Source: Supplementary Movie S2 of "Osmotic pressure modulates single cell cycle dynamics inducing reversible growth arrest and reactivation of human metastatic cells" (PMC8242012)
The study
The authors raise the osmotic pressure of the culture medium with 300 Da polyethylene glycol (PEG 300) and follow the cell cycle, nuclear size and migration of individual cells. The cells are MDA-MB-231, a human metastatic breast cancer line, stably expressing the FUCCI2 cell cycle reporter (MDA-FUCCI2).

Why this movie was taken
It is an example of single-cell tracking under hyperosmotic stress; whether the medium was 380 or 460 mOsm/kg is not stated (control medium is 320). Cells were left to adhere on glass for 24 h before imaging. Single panel, phase contrast (grey) overlaid with fluorescence: red is mCherry-hCdt1, present in the nucleus in G1; green is mVenus-hGeminin, present in S/G2/M. Images were taken every 30 min with a 10x objective; the printed clock runs from 0 to 71 h. Scale bar 20 µm.

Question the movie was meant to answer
How do the reporter colours, and so the cell cycle phase, of a single tracked cell behave over time under raised osmotic pressure?

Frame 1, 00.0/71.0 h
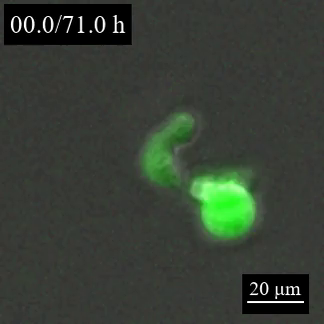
These are MDA-MB-231 breast cancer cells whose FUCCI2 reporters follow the ubiquitin ligases that drive the cell cycle. In G1, APC/C-Cdh1 destroys the geminin fragment while mCherry-hCdt1 builds up in the nucleus. From S phase, SCF-Skp2 removes hCdt1 and mVenus-hGeminin accumulates until APC/C clears it late in mitosis. PEG 300 raises external osmolarity, so water should leave, cell and nucleus shrink, and their contents become more crowded. In other cells such stress activates p38 (PMC9411163) and can delay cycle transitions; the experiment asks whether one cell still cycles through its reporters.

Both bodies show hGeminin and no visible hCdt1. The brighter one is a sphere about 19 µm across, with geminin signal filling it rather than marking a nucleus, and small blebs on the side facing its neighbour. That fits mitosis, when nuclear envelope breakdown releases geminin into the cytoplasm, but one frame cannot exclude rounding from stress or poor adhesion. The neighbour, on which the view is centred, is bent and has two unequal lobes, each with its own geminin maximum. Together they hold less than a third of the sphere's signal. It may therefore be a pair of daughters from a division just finished, still carrying residual geminin, or a single bent cell in early S.

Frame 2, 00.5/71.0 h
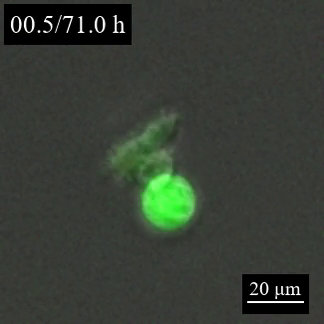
The bright cell is still rounded and rich in hGeminin, so APC/C has not cleared the reporter and the cell has not divided. It keeps its diameter of about 19 µm, so there is no measurable volume loss over this interval. Its blebs are gone and its outline is smooth, suggesting that the cortex has re-formed beneath the membrane, which argues against progressive apoptotic blebbing. Mitosis still fits, but so does a rounded, poorly attached S/G2 cell.

The two bodies now touch: the sphere has come about 20 µm closer, measured relative to the bent neighbour on which the view is centred. Either could have moved. A sphere with no visible protrusion is unlikely to crawl that fast, so it was probably pulled or drifted on weak adhesions, or the neighbour moved toward it.

The neighbour has lost its smooth bent shape and become ragged, granular and dimmer at its peak. New daughters often bleb and ruffle as they re-spread, so this fits a pair fresh from division; a degenerating cell is the alternative.

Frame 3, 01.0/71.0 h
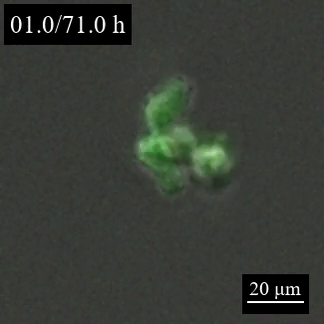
The rounded cell has left its geminin-rich state within 30 minutes, most simply by completing mitosis, although no cleavage furrow was caught. The 19 µm sphere is gone, and the cluster now holds about four reporter-carrying bodies, the compact ones about 13-15 µm across, plus a small pale one. Splitting the sphere equally would give daughters of about 15 µm, so the sizes fit. The cluster's total hGeminin has halved, and the real fall is larger because the sphere was saturated. That fits APC/C-driven destruction at anaphase and mitotic exit; flattening should dim a cell without lowering its total.

The remaining reporter is shared evenly: the elongated lobe and the outlying round one each hold about a quarter, and the joined bodies between them the other half. Four daughters, two from the sphere and two from the bent neighbour, would explain this, though overlap prevents assigning them.

Death is still an alternative, since a ruptured or fragmented cell would also lose reporter by leakage. hCdt1 is not convincingly visible, but that does not separate the two, since G1 daughters normally need hours to accumulate it.

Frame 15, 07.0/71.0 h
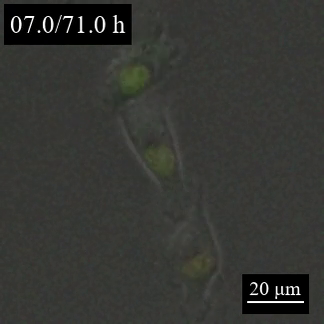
Both original cells have divided, and their daughters have entered G1. By 3 h four separate nuclei were present among flattening cells, which argues strongly against the death I considered. The bent neighbour had probably divided at or just before the start, since its two lobes already carried about as much geminin as two daughters do at 1 h.

From 2 to 4 h the daughters changed from round to spread and elongated, probably as mitotic cortical tension relaxed and integrin adhesions re-formed. The reporter is now confined to smooth nuclei about 11 µm across, so nuclear envelopes and import are restored. The daughters then moved apart; three remain here, and the fourth migrated out of view.

The nuclei are dimmer, with hCdt1 emerging beside the mVenus signal, most strongly in the lowest cell. After division, this mixture fits early G1 rather than G1/S: hCdt1 accumulates while residual geminin fades. mVenus therefore falls in two steps, abruptly at division and then slowly, with the tracked nucleus losing roughly half of its remaining signal between 4 and 7 h. Raised osmolarity has not blocked mitotic exit, spreading or motility here.

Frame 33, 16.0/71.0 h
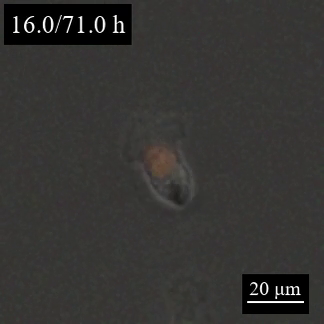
The tracked cell progresses through G1: hCdt1 builds up in its nucleus as the mVenus signal fades. The two signals balance at about 8 h, hCdt1 dominates by about 13-14.5 h, and it is still rising at 16 h. This supports my early-G1 reading; low SCF-Skp2 activity probably lets hCdt1 accumulate while APC/C-Cdh1 keeps geminin low. Timing differs between cells: the lower cell was ahead at 8.5 h, while the upper one still carried strong mVenus at 11.5 h.

The cell's repeated brief compactions, at 9, 10.5, 11.5 and 12.5 h and again at 15-16 h, were not mitosis, because hCdt1 persisted in a bounded nucleus and the cell re-extended each time; probably its rear contracted. It alternates between a spindle with a thin tail and a compact body behind a broad lamella, and the lamella switches ends, suggesting Rac-driven protrusion with unstable polarity. Its nucleus, about 10-12 µm across, does not measurably shrink.

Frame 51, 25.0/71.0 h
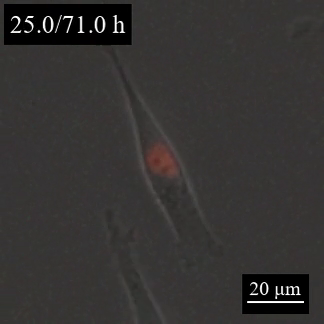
The tracked cell remains in G1 about 24 h after its division, and its reporter shift is almost complete: total hCdt1 rises by about half from 16 to 25 h while mVenus fades to at most a trace. APC/C-Cdh1 activity with low SCF-Skp2 activity would maintain this state. hCdt1 fills the nucleoplasm around dark spots that are probably nucleoli. So long a G1 could reflect stress delay or quiescence, but needs the control for comparison.

The cell keeps alternating between extension and contraction. It is a spindle at 16.5-17 h, compact at 18-19 h, a spindle again at 19.5 h, and a rounded then triangular body at 20-20.5 h. It re-elongates by 21-22 h and shortens once more at 22.5-23 h. From 23.5 to 25 h it holds a length over 70 µm, with a broad lower lamella and a thin upper tail, so polarity is steadier for this stretch, probably through front Rac and rear contractility. The tail meets a neighbour's process at 23.5 h, so contact may help hold it out. The nucleus stays about 12-13 µm long, with no measurable shrinkage.

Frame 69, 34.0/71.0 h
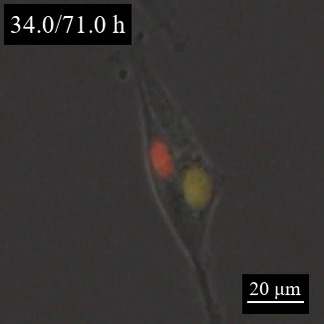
The tracked cell is still in G1 about 33 h after division: its nucleus keeps accumulating hCdt1 and shows no clear mVenus-hGeminin. A neighbour carrying both reporters comes into view by 27.5 h and lies alongside by 29.5 h. Its mVenus climbs from about 0.65 to 0.8 of its hCdt1 signal by 34 h, so SCF-Skp2 and APC/C-Cdh1 activities are probably switching at G1/S. Shared medium has therefore not imposed one common G1 state, and the tracked cell's delay is partly individual.

At 26.5 h the tracked cell had withdrawn its long tail and its nucleus was notched; it was smooth again by 28 h, so retraction probably bent it elastically. The cell then re-elongated along the same axis. At 33 h it abruptly pulled in its lower end and rounded into a phase-bright ball, while the neighbour shifted about 60 µm past it in the view. Most simply its lower adhesions failed and it recoiled toward its upper end. hCdt1 stayed in a bounded nucleus, which argues against mitosis, and it had re-spread by 33.5 h.

At 34 h the cells overlap and its nucleus narrows to about 8 by 14 µm with brighter hCdt1 but no jump in the total. Lateral squeezing, thickening the nucleus in depth, probably explains this better than osmotic shrinkage.

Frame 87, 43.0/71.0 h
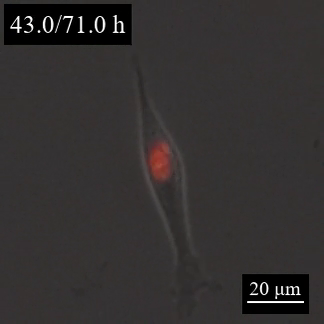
The tracked cell is still in G1 about 42 h after its division: its total hCdt1 rises by about another fifth and mVenus-hGeminin stays undetectable, consistent with sustained APC/C-Cdh1 and low SCF-Skp2 activity. The neighbour beside it moves on: its mVenus rises by about half between 34 and 36.5 h and overtakes its hCdt1, so it is probably entering S phase. A second neighbour, alongside at 35-36 h, also carries both reporters with hGeminin the stronger, as in early S. Both have left by 37 h, so this medium still permits cycle progression and fast movement. The delay is increasingly likely to be a quiescence-like state of this cell, but only the control population could tie it to osmolarity.

Its nucleus widens a little after the neighbours leave, consistent with some squeezing, but narrows again at 39.5-40 and 43 h with no cell beside it. Confinement by the cell's own slender, tensed cortex therefore probably contributes; some volume loss remains possible.

The cell keeps its axis as a long spindle. By 41.5-43 h its lower end fans into branched protrusions, and between those times the upper tail retracts into view, probably reflecting Rac-driven protrusion at the front and myosin-driven retraction behind.

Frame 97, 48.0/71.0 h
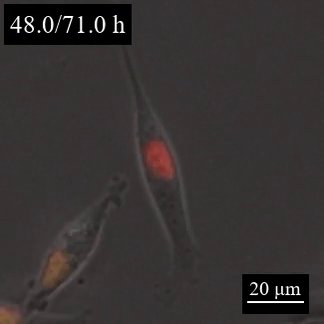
The tracked cell is still in G1, or a quiescence-like state, about 47 h after its division: its nucleus keeps hCdt1 with no clear mVenus-hGeminin. What changes is its polarity. By 44 h the lower fan had collapsed into a thin tail, and by 44.5-45.5 h the upper end had spread into a lamella. By 46.5 h the upper end was a tail again, and the lower end was broad by 47-48 h. The axis therefore persists while the front swaps ends. Probably two poles compete for Rac activity, with contractility at the losing end. The nucleus stays about 8-9 by 14-15 µm, with no measurable shrinkage.

A neighbour carrying both reporters sends a blunt-tipped process about 30 µm nearer in the last hour, measured relative to the tracked nucleus, but a gap remains, so contact cannot explain the earlier reversals. Its mixed signal fits G1/S or early G1.

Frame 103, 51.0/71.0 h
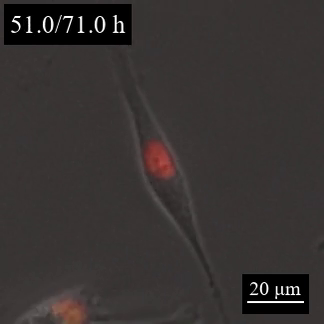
The tracked cell remains in G1, or a quiescence-like state, about 50 h after division: its nucleus keeps hCdt1 with no clear mVenus-hGeminin and no measurable shrinkage. Its front changes ends again. The lower end narrows at 49 h as neighbours' processes reach it, then broadens and extends by 50 h. By 51 h, with these neighbours mostly gone, it is a thin tail and the upper end has widened. Contact may briefly suppress Rac-driven protrusion, but competition between the two poles better explains the later reversal.

The neighbours are in other phases. One with both reporters rounds up by 49.5-50.5 h, but it keeps a bounded hCdt1-positive nucleus, so this is probably detachment or contraction, not mitosis. A cell with stronger hGeminin but some remaining hCdt1, probably in early S, appears on opposite sides of the tracked cell's lower end at 49 and 50 h. If it is one cell, its nucleus moved roughly 80 µm within the hour, relative to the tracked nucleus, most of it in the second half hour; its brighter hGeminin at 50 h leaves a second cell possible. Raised osmolarity therefore does not hold every cell in G1.

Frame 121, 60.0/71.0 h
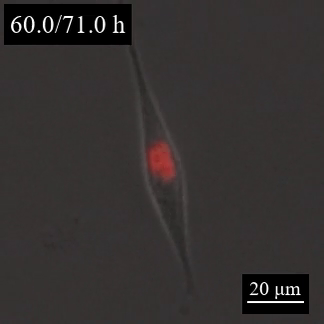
The tracked cell stays in G1, or a quiescence-like state, about 59 h after its division. Its nucleus still accumulates hCdt1, by roughly another sixth since 51 h, with no clear mVenus-hGeminin, so APC/C-Cdh1 activity probably remains high and SCF-Skp2 activity low. The nucleus keeps its elongated shape at roughly 9 by 14 µm, with no measurable shrinkage, so this is gain of reporter rather than concentration in a smaller nucleus.

The cell goes on remodelling its ends along the same axis, now with no neighbouring cell body in view. The upper lamella lasts until 52 h and has withdrawn by 52.5 h, when the lower end broadens. The lower end is thin at 54-55.5 h, broad again at 57-58.5 h, and by 60 h has narrowed to a tail. These changes without visible contact support internally generated switching, probably through local Rac-driven protrusion and myosin-driven retraction.

However, apart from a slight widening at 54.5 h, the upper end stays narrow from 52.5 h, even when the lower end thins. My picture of two poles simply trading the front was therefore too strict: protrusion can also lapse at both ends, leaving a bipolar spindle without a clear leader. Arrest in G1 has not stopped this cell's shape changes.

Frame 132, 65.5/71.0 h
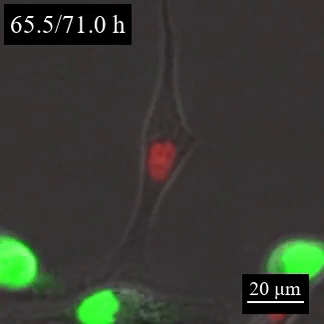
The tracked cell is still in G1, or a quiescence-like state, about 64.5 h after division: hCdt1 persists, mVenus-hGeminin stays undetectable, and its nucleus remains about 9-10 by 14 µm. Three strongly hGeminin-positive neighbours, probably in S/G2, appear beside its lower end by 65.5 h, with an hCdt1-positive cell nearby. Nearby cells in the same medium therefore still pass beyond G1.

After holding a bipolar spindle to 62 h, the cell pulls in its upper tail to about 23 µm from the nucleus by 63.5 h, and its body bulges and brightens. Myosin contraction probably thickened it; the intact hCdt1-positive nucleus argues against mitotic rounding. The cell re-extends by 64.5 h, and an hour later has a long thin upper tail, a lower end fanned toward the neighbours and a pointed side protrusion. Because the view follows its nucleus, the group's sudden arrival probably reflects the cell advancing while its tail stayed anchored, though neighbour migration could contribute.

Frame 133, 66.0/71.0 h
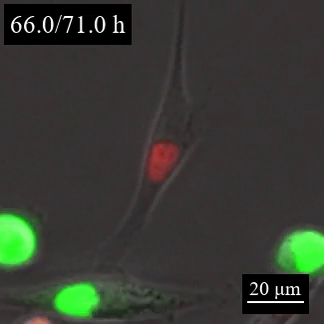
The tracked cell stays in G1 or a quiescence-like state, with hCdt1 in a nucleus of about 10 by 14-15 µm and no clear mVenus-hGeminin. Its pointed side protrusion has broadened into a ragged lamella beside the nucleus, while the lower fan has narrowed to a process reaching the edge of a spindle-shaped hGeminin-positive cell. Protrusive activity, probably Rac-driven, is shifting to the flank; contact may restrain the lower end, though this cell has narrowed there without neighbours. The long upper tail remains.

A second hGeminin-positive neighbour, on the side away from the new lamella, has withdrawn its process and become a smooth sphere about 19 µm across, filled with reporter. It resembles the opening cell before its division, so it is probably entering mitosis, which would put it beyond my earlier S/G2 label; rounding by detachment remains possible. The spindle-shaped neighbour still has a bounded hGeminin-positive nucleus, consistent with S/G2.

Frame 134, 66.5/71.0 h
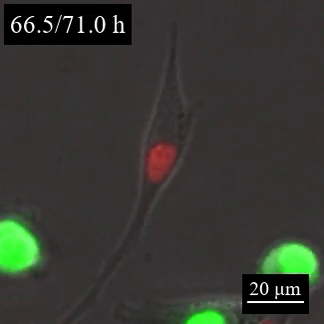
The tracked cell abandons its flank protrusion and returns to a slender bipolar shape, still in G1 or a quiescence-like state: its nucleus, still about 10 by 14-15 µm, carries hCdt1 with no clear mVenus-hGeminin. The ragged lamella beside the nucleus has shrunk toward a smooth edge, and the upper tail has retracted until its tip lies about 48 µm from the nucleus, so the shift of protrusion to the flank that I described was short-lived. Myosin-driven retraction probably withdrew both. The lower process now reaches beyond 60 µm; it may have extended, or was partly hidden by the spindle-shaped neighbour. It stays thin although that neighbour has apparently moved away, by roughly 45 µm, which weakens contact as the restraint.

The geminin-filled round cell has not divided; its outline is now less spherical, but no furrow is visible, so mitosis remains probable rather than shown. The other round cell keeps hGeminin in a bounded nucleus within a paler cytoplasm, so its envelope is probably intact: G2, or early prophase at most.

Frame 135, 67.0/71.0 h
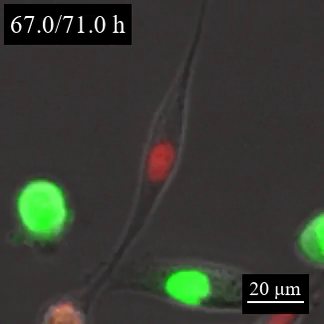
The tracked cell moves its nucleus forward into its lower process while its upper tail stays anchored. The view follows the nucleus, and the two round neighbours shift together by roughly 15-17 µm toward the upper end, most simply because the tracked nucleus moved the opposite way. The upper tail, 48 µm long before, now exceeds 57 µm and leaves the view, as expected if its tip held still. Adhesion probably fixes that tip while actomyosin pulls the nucleus. The spindle-shaped neighbour's apparent departure at 66.5 h may therefore have been partly this cell's own movement. Its flank is now smooth, and its nucleus keeps hCdt1 without clear mVenus-hGeminin, so G1 or a quiescence-like state continues.

The geminin-filled round cell is slightly oval, about 17 by 20 µm, with small geminin-containing blebs or retraction remnants at its base. It has no furrow and retains its reporter, fitting mitosis before APC/C clears geminin. A compact neighbour carrying both reporters appears beside the lower process.

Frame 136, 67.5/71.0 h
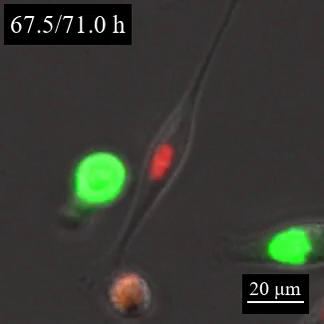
The tracked cell continues pulling its nucleus into the lower process, still in G1 or a quiescence-like state with hCdt1 and no clear mVenus-hGeminin. The geminin-filled round cell and the double-positive neighbour shift together by about 23-25 µm in the view, so the tracked nucleus most simply moved that far the opposite way. The process ahead shortens from nearly 60 to about 40 µm, while the upper tail still leaves the view; the nucleus therefore probably advanced faster than the front. It narrows to about 7 by 14 µm, and hCdt1 looks brighter, suggesting deformation during actomyosin-driven transport, although some volume loss is possible. The spindle-shaped neighbour shifts about 15 µm more than the others, so it is migrating itself.

The geminin-filled cell is again nearly spherical, undivided at least 1.5 h after rounding, and tethered by a short stalk. Prolonged mitosis remains likely, but detachment is less easily dismissed. The double-positive cell is a granular sphere about 14 µm across, without a clear nucleus, so it may be detaching or dying.

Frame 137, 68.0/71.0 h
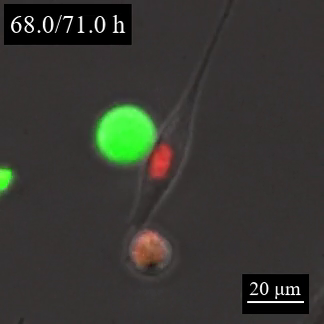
The tracked cell keeps moving its nucleus into the lower process, still in G1 or a quiescence-like state about 67 h after its division, with hCdt1 and no clear mVenus-hGeminin. The round geminin-filled cell and the double-positive cell again shift together in the view, now by about 17 µm, so the nucleus has most simply advanced roughly 55-60 µm since 66.5 h. The visible process ahead shortens to about 24 µm, though its end may lie beneath the double-positive cell. The tail still leaves the view beyond 60 µm, which fits an anchored rear. The nucleus stays near 8 by 13 µm, so there is no further measurable narrowing.

The geminin-filled cell has lost its stalk and become a smooth sphere about 21 µm across, up from about 18 µm. Mitotic swelling is usually modest in other cells, so fuller rounding, stalk uptake or focus probably contributes. It remains undivided at least 2 h after rounding, fitting prolonged mitosis without excluding detachment. The granular double-positive cell stays round, its fate unresolved.

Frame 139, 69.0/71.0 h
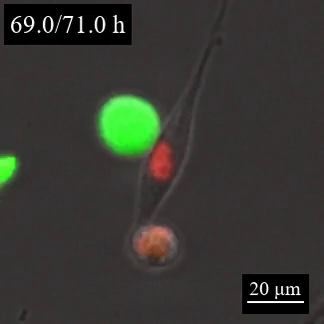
The tracked cell has almost stopped moving its nucleus forward, and it stays in G1 or a quiescence-like state about 68 h after its division, with hCdt1 and no clear mVenus-hGeminin. Its neighbours and a speck on the glass shift together by only about 2-3 µm in an hour, compared with about 17 µm in the previous half hour. The cell remains a tense spindle with a tail leaving the view, so actomyosin pulling probably now balances adhesion and rear tension; the double-positive cell over its front may also obstruct it. A small knob on the tail about 45 µm from the nucleus could be a varicosity or early retraction. The nucleus, about 8-9 by 14 µm, tapers beside the round cell, perhaps from local pressure, without measurable shrinkage.

The geminin-filled cell remains about 21 µm across, without a furrow or reporter loss, at least 3 h after rounding. Unstressed mitosis usually takes about an hour, so checkpoint delay, or rounding without mitosis, becomes more plausible. The granular double-positive cell remains round and has not fragmented.

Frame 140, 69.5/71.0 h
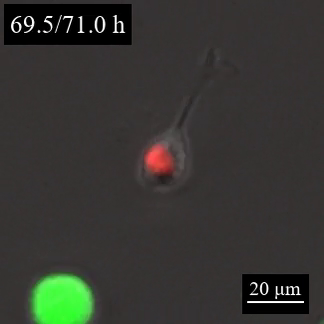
The tracked cell has released its lower adhesions and recoiled toward its anchored tail, still in G1 or a quiescence-like state with hCdt1 and no clear mVenus-hGeminin. The geminin-filled round cell shifts about 67 µm in the view, parallel to the tail. Most simply the nucleus sprang back that far, undoing its recent advance, though drift of the round cell could contribute. Front adhesions probably failed under actomyosin tension, making my balance at 69 h transient.

The long process ahead is gone and the body is a compact teardrop. The tail shortens to about 43 µm, its forked tip now in view. The nucleus rounds from about 8-9 by 14 µm to 11 by 11 µm without clear loss of projected area, which supports cell tension as the cause of its elongation. Its bounded hCdt1 signal argues against mitotic rounding; brightening fits thickening in depth.

The geminin-filled cell, if the same one, remains undivided at least 3.5 h after rounding.

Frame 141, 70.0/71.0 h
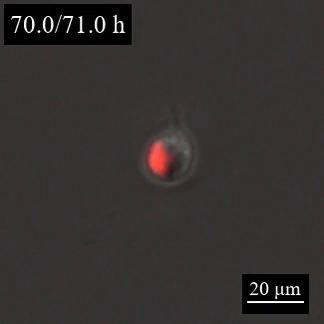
The tracked cell completes its recoil, pulling in most of its tail and rounding up while it stays in G1 or a quiescence-like state about 69 h after division. The tail shrinks from about 43 to 19 µm from the nucleus, leaving a short stub on a smooth body about 17-18 µm across. Cortical actomyosin contraction with weakened adhesion probably explains this. Mitosis does not fit, because hCdt1 stays in a bounded nucleus without clear mVenus-hGeminin. No blebs or fragments suggest death, though detachment could precede it.

The nucleus now lies against one side of the cell, about 8.5 by 12.5 µm, with a flattened face toward the cytoplasm. Since it is elongated again without a stretched cell, tension along the spindle cannot be the only cause, as I implied at 69.5 h; pressure from crowded organelles, or a tilted nucleus, may contribute.

The geminin-filled cell has left the view, which a further recoil of about 24 µm toward an anchored tip could explain, so its fate remains unknown.

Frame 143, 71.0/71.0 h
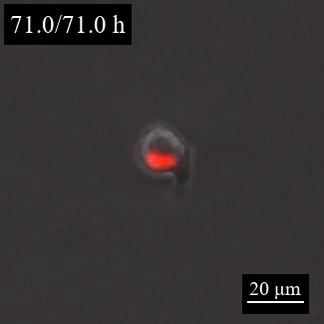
The tracked cell finishes rounding and then begins to re-spread. By 70.5 h it has absorbed its tail stub and is a smooth sphere. By 71 h a thin, phase-dark flap, angular and about 5 µm wide, runs along its flank and almost 10 µm past the body. This is probably a new Rac-driven lamella finding adhesion, which makes the detachment or death I considered at 70 h less likely, though one frame cannot show it is stable.

The nucleus turns through roughly 90° in the hour, its flattened face still toward the cytoplasm. The brighter cytoplasm turns with it, suggesting that the cell, or its whole interior, rolled after losing its anchor. At about 7.5 by 11.5 µm the nucleus looks slightly smaller, but tilt could explain that.

hCdt1 persists without clear mVenus-hGeminin, so after one division this cell ends in G1, or a quiescence-like state, about 70 h later. Its dividing neighbours and the missing control prevent attributing that arrest to osmolarity alone.

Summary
FUCCI2 reports alternating ubiquitin-ligase activity: APC/C-Cdh1 removes hGeminin from late mitosis through G1, while hCdt1 accumulates in G1 until SCF-Skp2 removes it from S phase. At 0 h a geminin-filled sphere lies beside a dimmer, two-lobed body. The sphere divides by 1 h; the other had probably just divided, and four nuclei are present by 3 h, although no furrow was caught. The view probably follows the two-lobed body's lineage, since the view is centred on it. The tracked daughter spreads by 4 h, carries a mixed signal at 7 h, becomes hCdt1-dominated by about 13-14.5 h and has at most a trace of mVenus by 25 h. It then stays hCdt1-positive to 71 h, in G1 or a quiescence-like state, while its protrusions repeatedly switch ends, probably through competing Rac-driven protrusion and myosin-driven retraction. It recoils and rounds briefly at 33 h. From 66.5 to 68 h its nucleus apparently advances 55-60 µm; at 69.5 h the cell recoils again, rounds by 70.5 h and begins re-spreading at 71 h. Meanwhile a neighbour gains hGeminin from 27.5 to 36.5 h, so other cells pass beyond G1.

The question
The movie answers it for one cell. The reporter sequence is residual hGeminin after division, mixed signal in early G1 (7 h), then hCdt1 essentially alone from about 25 h to 71 h. The cell left mitosis but did not visibly enter S phase again during roughly 70 h. The authors' own legend calls it growth-arrested, in the "G1 incomplete" group. In their companion movies a tracked cell at 320 mOsm/kg passes from hCdt1 through both reporters (about 14.5-17.5 h) to hGeminin by 19.5 h and divides again at 29 h, whereas a cell at 460 mOsm/kg stays hCdt1-positive to about 82 h. In the wider fields, labelled nuclei rise roughly fourfold in control over 90 h but less than twofold at 460 mOsm/kg. So this G1 is abnormally long and fits an osmotic effect. One cell at unstated osmolarity cannot prove the cause, its mother's division was not resolved, and FUCCI2 alone does not cleanly separate long G1 from quiescence.

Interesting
First, total nuclear hCdt1 about doubles from 25 to 60 h while projected nuclear area stays near 80 µm², then nearly levels off. This is accumulation, not just thickening or shrinkage. In mouse immune cells, high Cdt1-reporter signal marks G0 rather than cycling G1 (PMC3774768), so a quiescence-like state is plausible; confidence is moderate. Combine a CDK2 activity sensor, p21 or phospho-Rb staining and confocal nuclear volume in both media.

Second, the nucleus narrows to about 7 by 14 µm while advancing (67.5 h), then becomes 11 by 11 µm on recoil (69.5 h), with its total hCdt1 nearly unchanged. Cell tension probably shapes it more than osmolarity does. I am fairly confident, although re-elongation at 70 h shows other influences. Laser-cut the tail or inhibit myosin II while measuring three-dimensional volume.

Third, a neighbour stays round and geminin-filled from 66 h to at least 69 h, probably to 69.5 h; the tracked control cell in a companion movie rounded and divided within about an hour. Crowding may prolong mitosis, but detachment is possible; confidence is low. Image chromosomes with SiR-DNA, and test spindle-checkpoint dependence with an MPS1 inhibitor.

